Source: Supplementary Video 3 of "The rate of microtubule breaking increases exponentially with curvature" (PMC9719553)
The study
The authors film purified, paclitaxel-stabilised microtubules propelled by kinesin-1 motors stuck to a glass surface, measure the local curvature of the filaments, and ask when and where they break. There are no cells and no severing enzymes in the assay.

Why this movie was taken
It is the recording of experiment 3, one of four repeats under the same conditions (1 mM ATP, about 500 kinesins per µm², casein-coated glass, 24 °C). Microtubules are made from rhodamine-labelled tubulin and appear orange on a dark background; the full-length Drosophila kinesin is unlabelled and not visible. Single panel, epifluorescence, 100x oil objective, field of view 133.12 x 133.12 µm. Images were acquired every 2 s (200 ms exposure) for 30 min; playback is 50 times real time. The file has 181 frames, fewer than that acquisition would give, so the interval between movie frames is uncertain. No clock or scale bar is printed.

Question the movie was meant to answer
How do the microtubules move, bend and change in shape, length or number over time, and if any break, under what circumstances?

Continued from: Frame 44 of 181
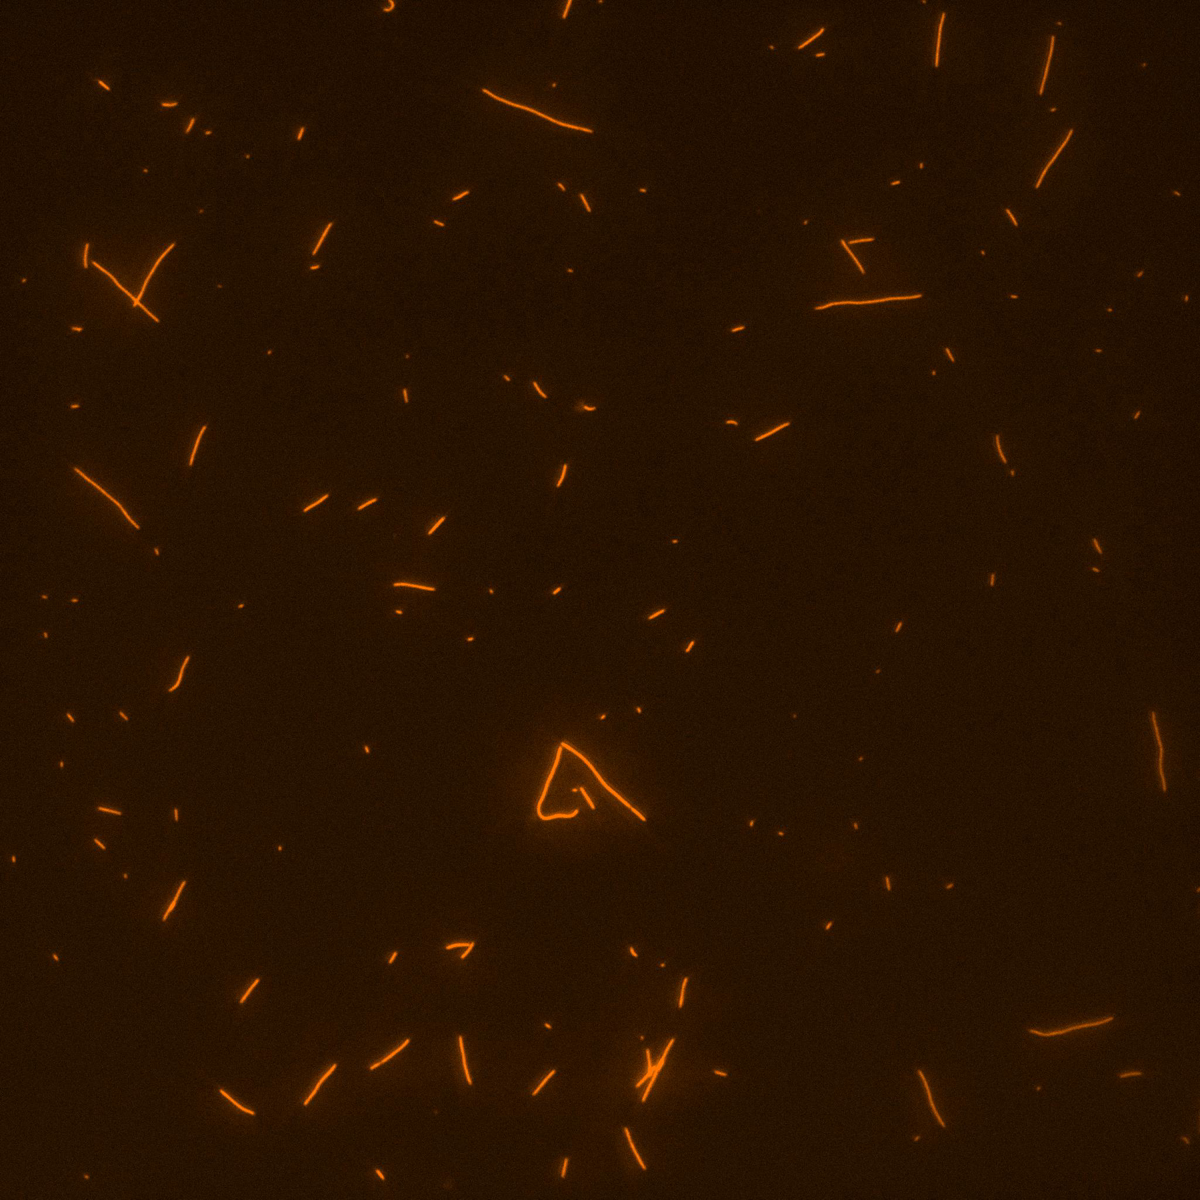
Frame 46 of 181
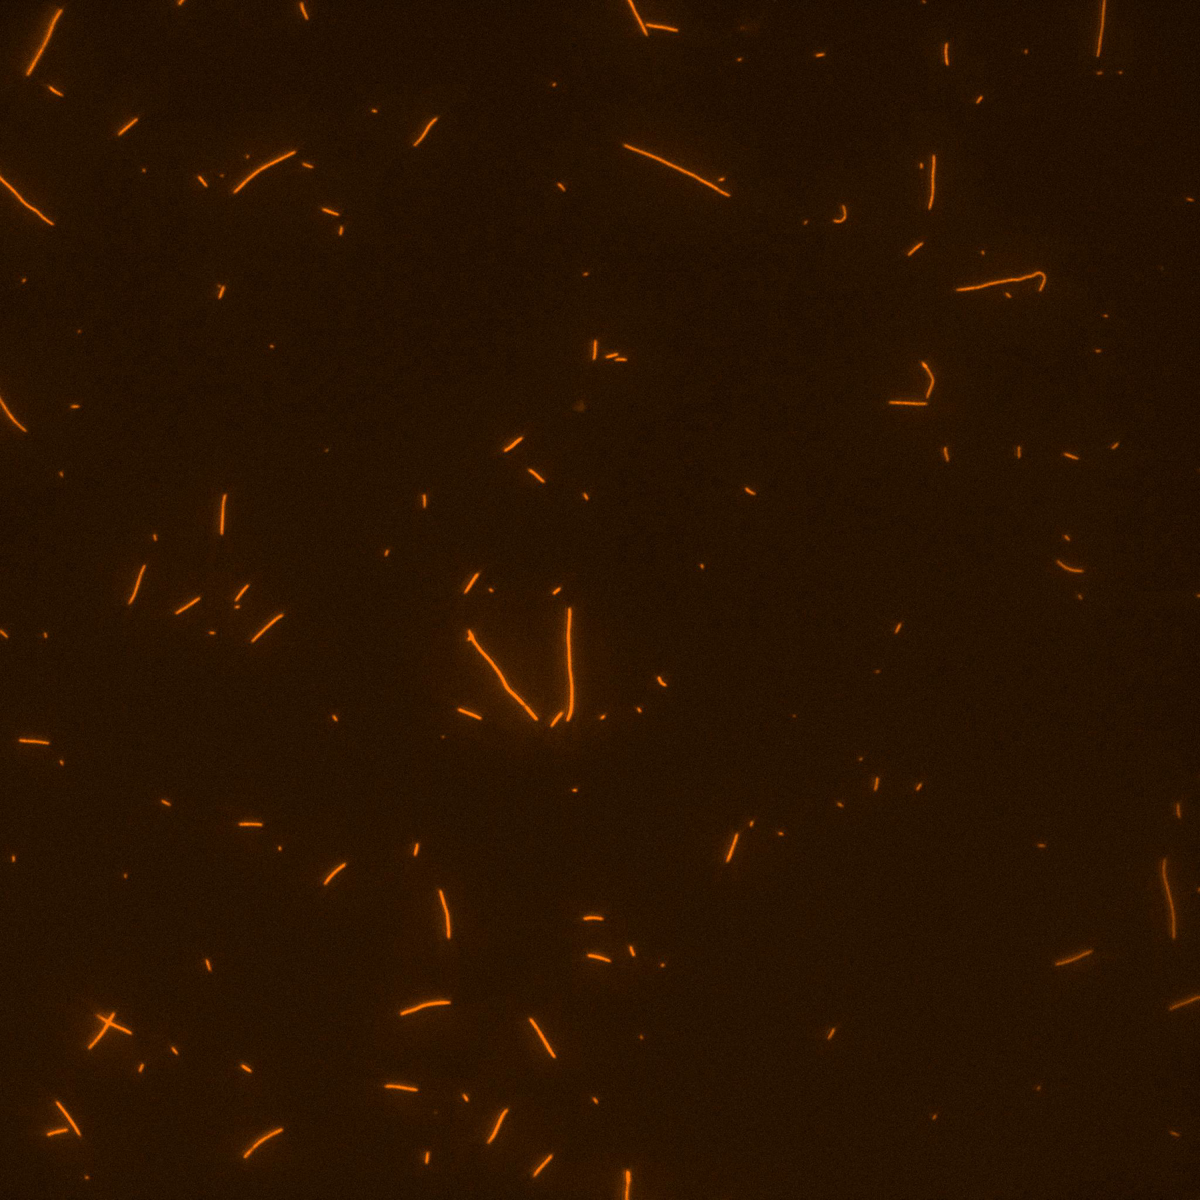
The kinesins pull the triangle apart into two microtubules of about 12.5 µm, which cross and then separate. Both arms had been moving toward its apex; a single lattice has one polarity, so its arms could not both lead that way. The apex was therefore two minus ends meeting, not a bend about to snap. One microtubule's curled tail follows its path and straightens, and neither loses measurable length at about 8 µm per movie frame.

The 3 µm piece inside the triangle glides off at the same speed and keeps its length, so nothing suggests it is a fragment. A shorter piece now between the two filaments probably came from ahead of them, moving the opposite way.

Elsewhere, a 12 µm microtubule's leading tip hooks to a radius of roughly 0.7 µm while its tail still advances at normal speed, and its contour is conserved. Deflection by a motor or obstacle is probable. I see no clear break, so sharp curvature alone again does not predict severing.

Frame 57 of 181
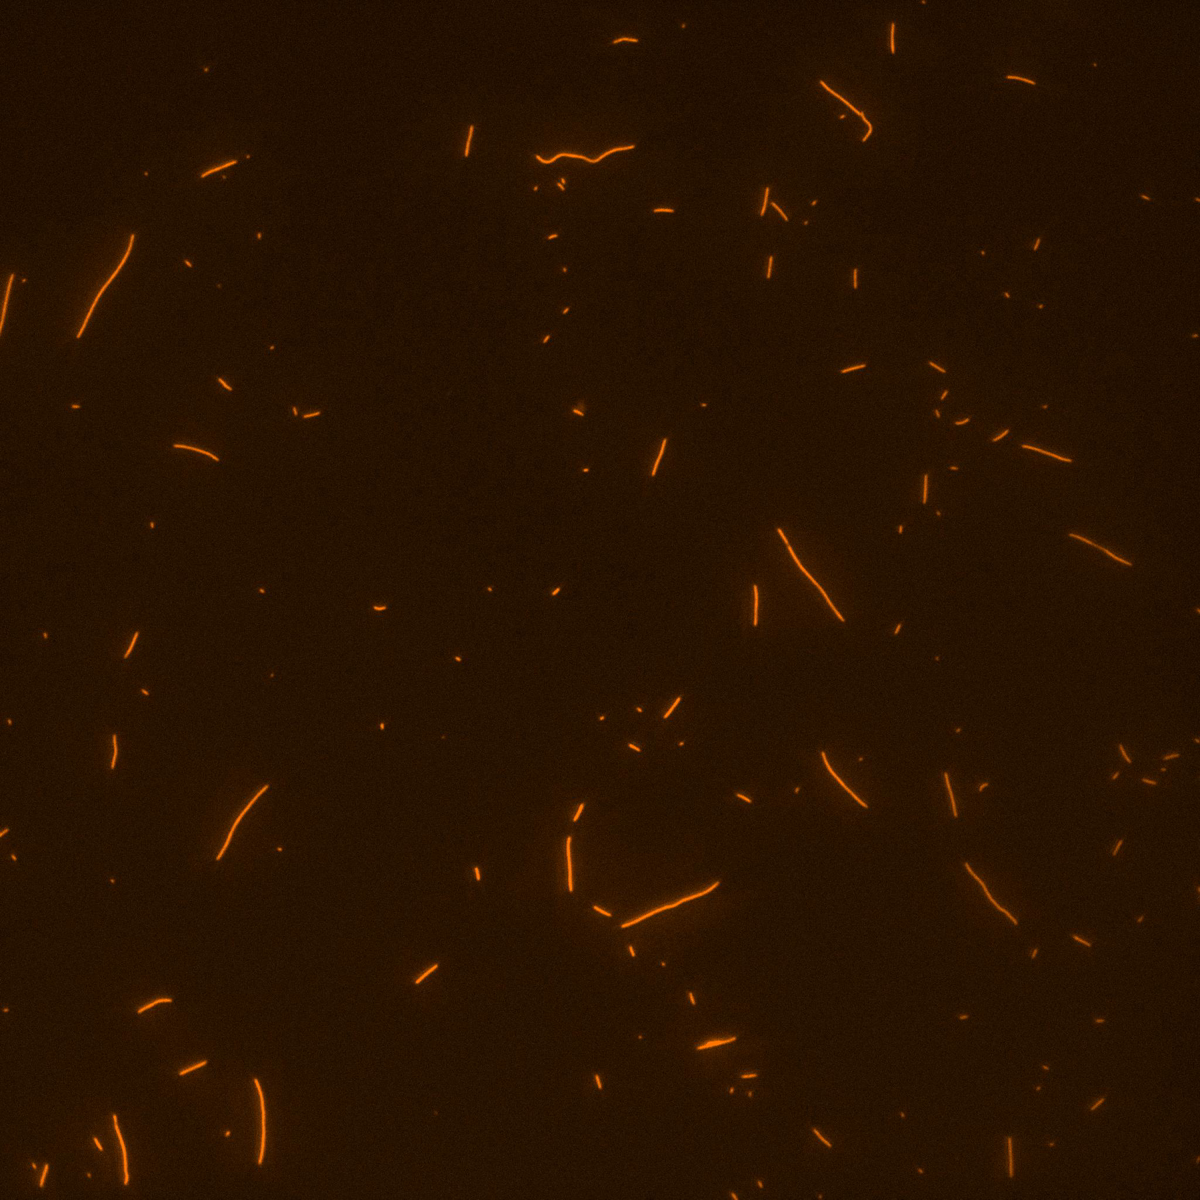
The kinesins again bend microtubules severely without a clear break. Near the field edge, a filament of about 12 µm buckles into waves, then coils into a loop of roughly 1-2 µm radius. A wavy filament of similar length soon lies beside that spot, so the loop probably opened intact, though identity is less certain across that gap. Pushing against a stalled leading end is a plausible cause; its short waves suggest motors hold the lattice at many points, preventing one broad arc.

Both microtubules from the former triangle keep their length. One leaves the field; the other makes a broad U-turn and is still about 12.4 µm after roughly 90 µm of travel, so repeated bending has not eroded it measurably.

An apparent branch on it is a 4 µm filament that approached separately, crossed and departed. Likewise, the 6 and 11.5 µm filaments now in a broken-looking arc were separate beforehand, so they are not fresh fragments of one lattice.

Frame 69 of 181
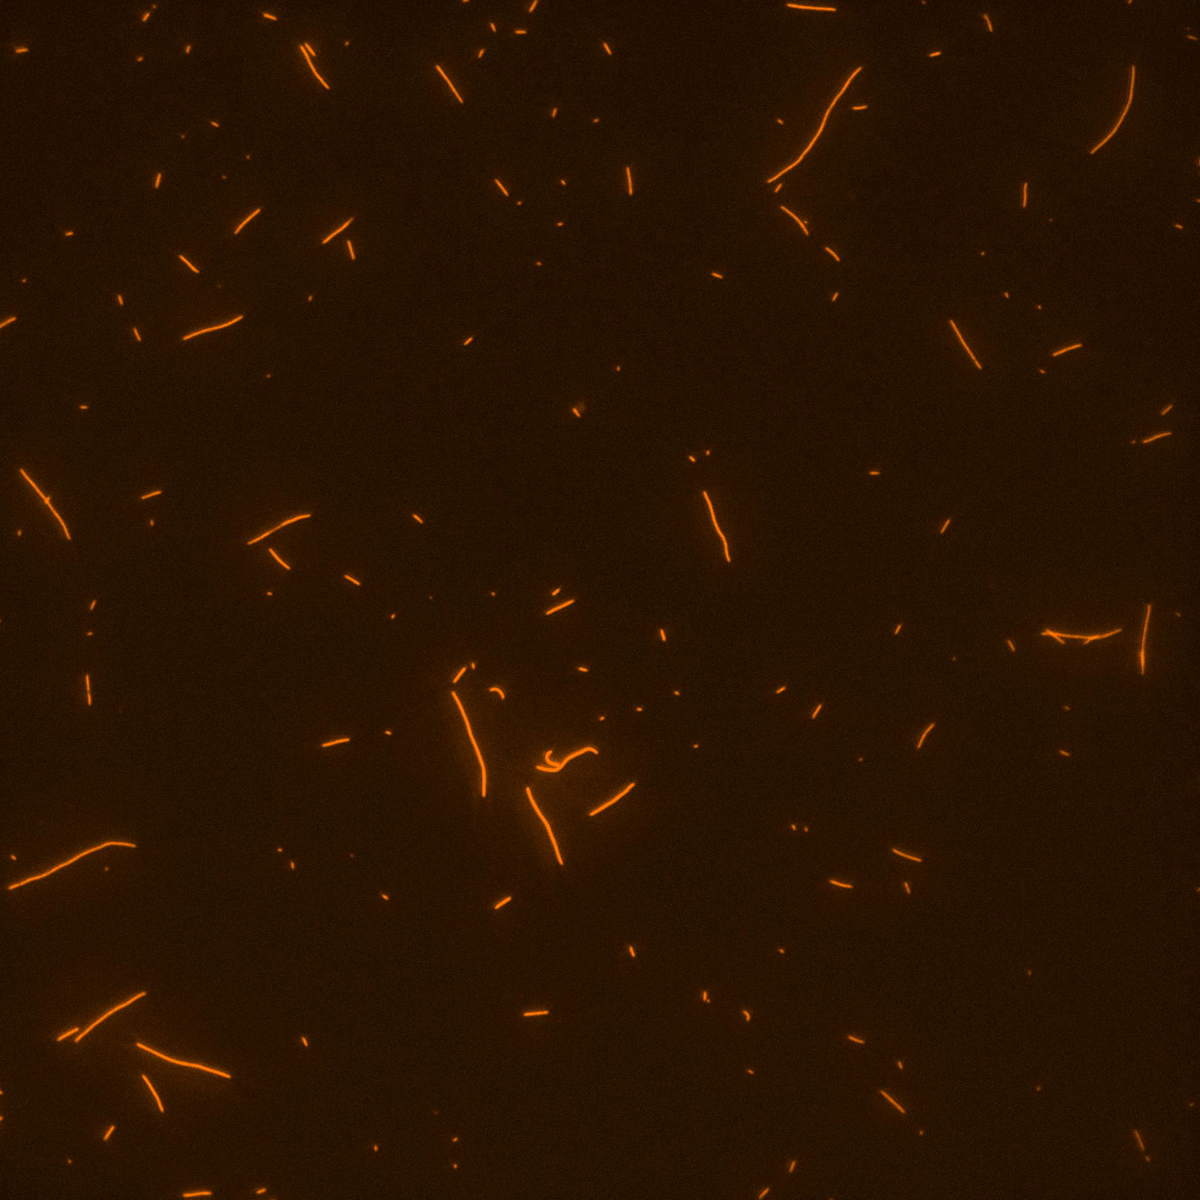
The kinesins have probably snapped the tip off the wavy filament that had coiled near the field edge. It measures 11.3 µm while its leading tip is driven into a new turn and its body bends into an S (frame 58). One frame later it leaves the turn at 10.3 µm and holds that length, while a hooked piece of about 1.2 µm stays behind where the tip had turned. That piece lingers a frame, then glides off on its own. The lengths add up, though a passing short filament cannot be fully excluded. The same filament had come through the tighter coil unharmed, so its bending history or a caught tip may matter as much as curvature.

Another filament of about 9.5 µm reverses its overall heading, folds into a hairpin of roughly 0.8-1 µm radius, then straightens at the same length. I cannot tell whether a motor or an obstacle deflected its tip.

Close by, a 12 µm microtubule briefly seems to carry a hooked branch. That hook belongs to a separate filament of about 5.6 µm, which had approached independently and leaves intact. A 7.3 µm microtubule has just gone wavy beside a tight hook, probably a short, curled neighbour, since its body alone still accounts for its earlier length.

Freely gliding filaments still advance about 8 µm per movie frame, so there is no sign of ATP or motor activity running down.

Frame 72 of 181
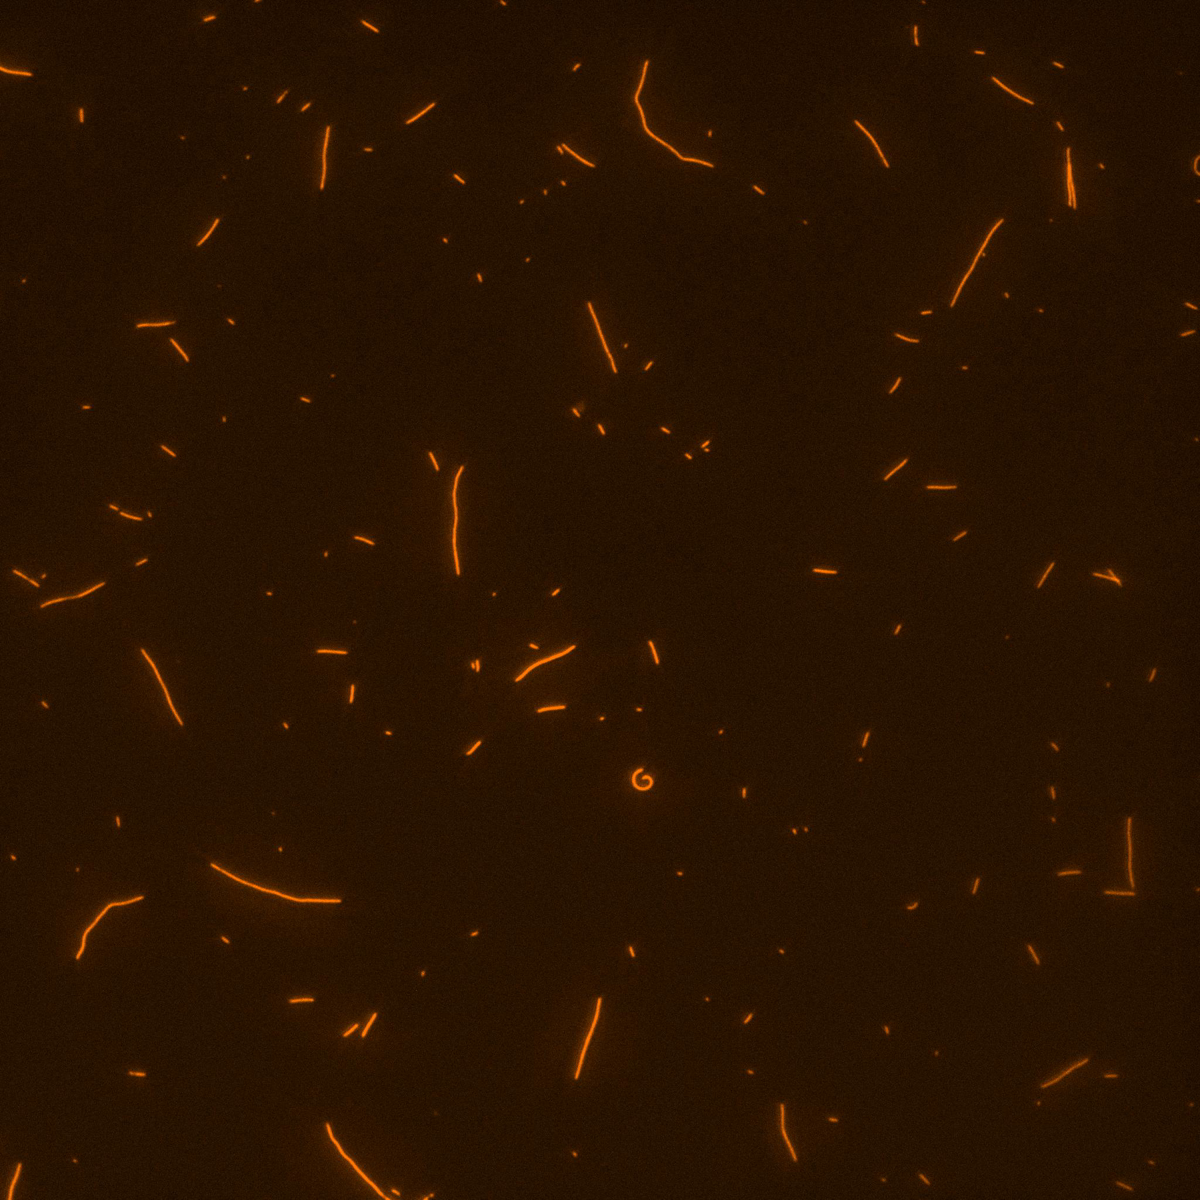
The kinesins have probably wound a microtubule of about 6 µm into a small spiral near the centre of the field, rather than carrying it through a bend. That filament disappears as the spiral appears within one movie frame, a few micrometres away and with no other filament of matching length left nearby. The spiral has a radius of about 1 µm and a contour of roughly 6-7 µm, so no loss is detectable. It then stays in place while neighbours keep gliding about 8 µm per frame. Pinning of the leading tip is a likely cause: motors pushing the free lattice behind it would spool it round. Unlike most earlier bends, this one is sustained, yet I see no break.

The wavy 7.3 µm microtubule straightens, turns sharply, crosses a short filament and remains 7.3 µm, supporting the view that its hook was a separate neighbour. Filaments of about 9, 12 and 16.5 µm also turn or straighten without measurable shortening.

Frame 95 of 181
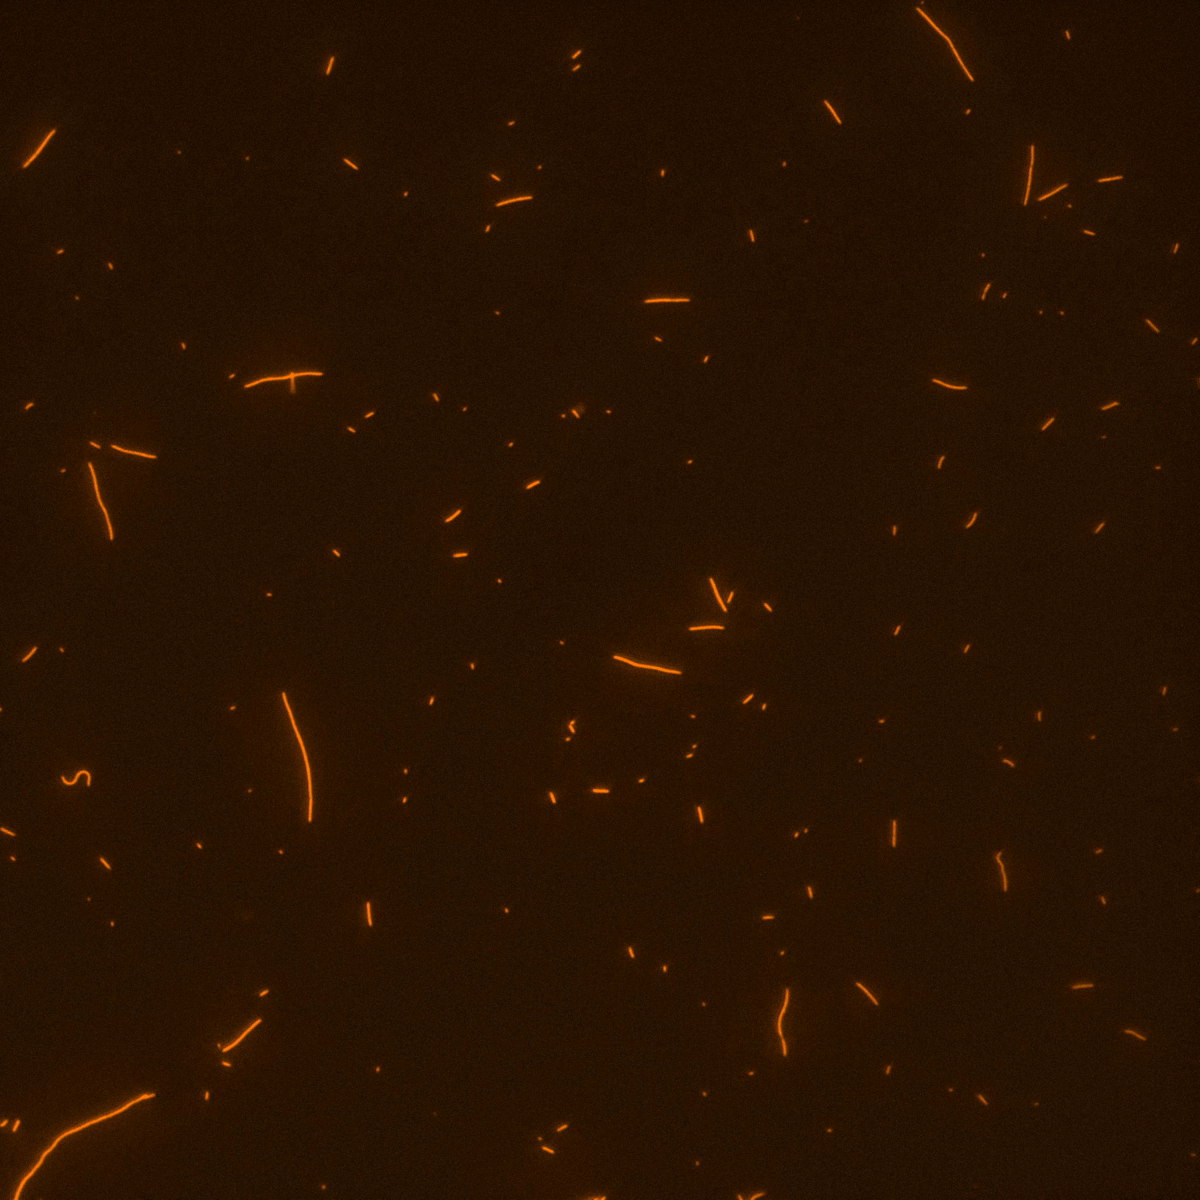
The spiral was a temporary trap, and its pinned tip has very probably broken off. In the very next frame (73) the filament is straight and leaving the site, and one frame later it is 8 µm away and gliding at the normal speed. It measures about 5.2 µm, against 5.9 µm before it was wound. A stuck piece of about 0.6 µm, absent before the spiral formed, remains at the spiral's site and stays there. The lengths add up. The simplest reading is that the motors wound the free lattice round a caught minus-end tip until it snapped next to the pin.

Other tight bends recover. A filament of about 7.6 µm winds its leading part into a loop of about 1 µm radius and leaves one frame later at 7.5-7.7 µm. A newly seen filament of about 5.2 µm now forms an S with bends of roughly 0.8 µm radius. Opposite curvatures suggest compression between motor attachments or successive tip deflections, rather than simple winding around one point.

Longer microtubules still glide about 8 µm per movie frame; those of about 7.5 and 14.5 µm keep their length over the last 30 µm or so. A filament of about 30 µm looks shorter only because it is leaving the field. Turnover leaves most earlier filaments untraceable.

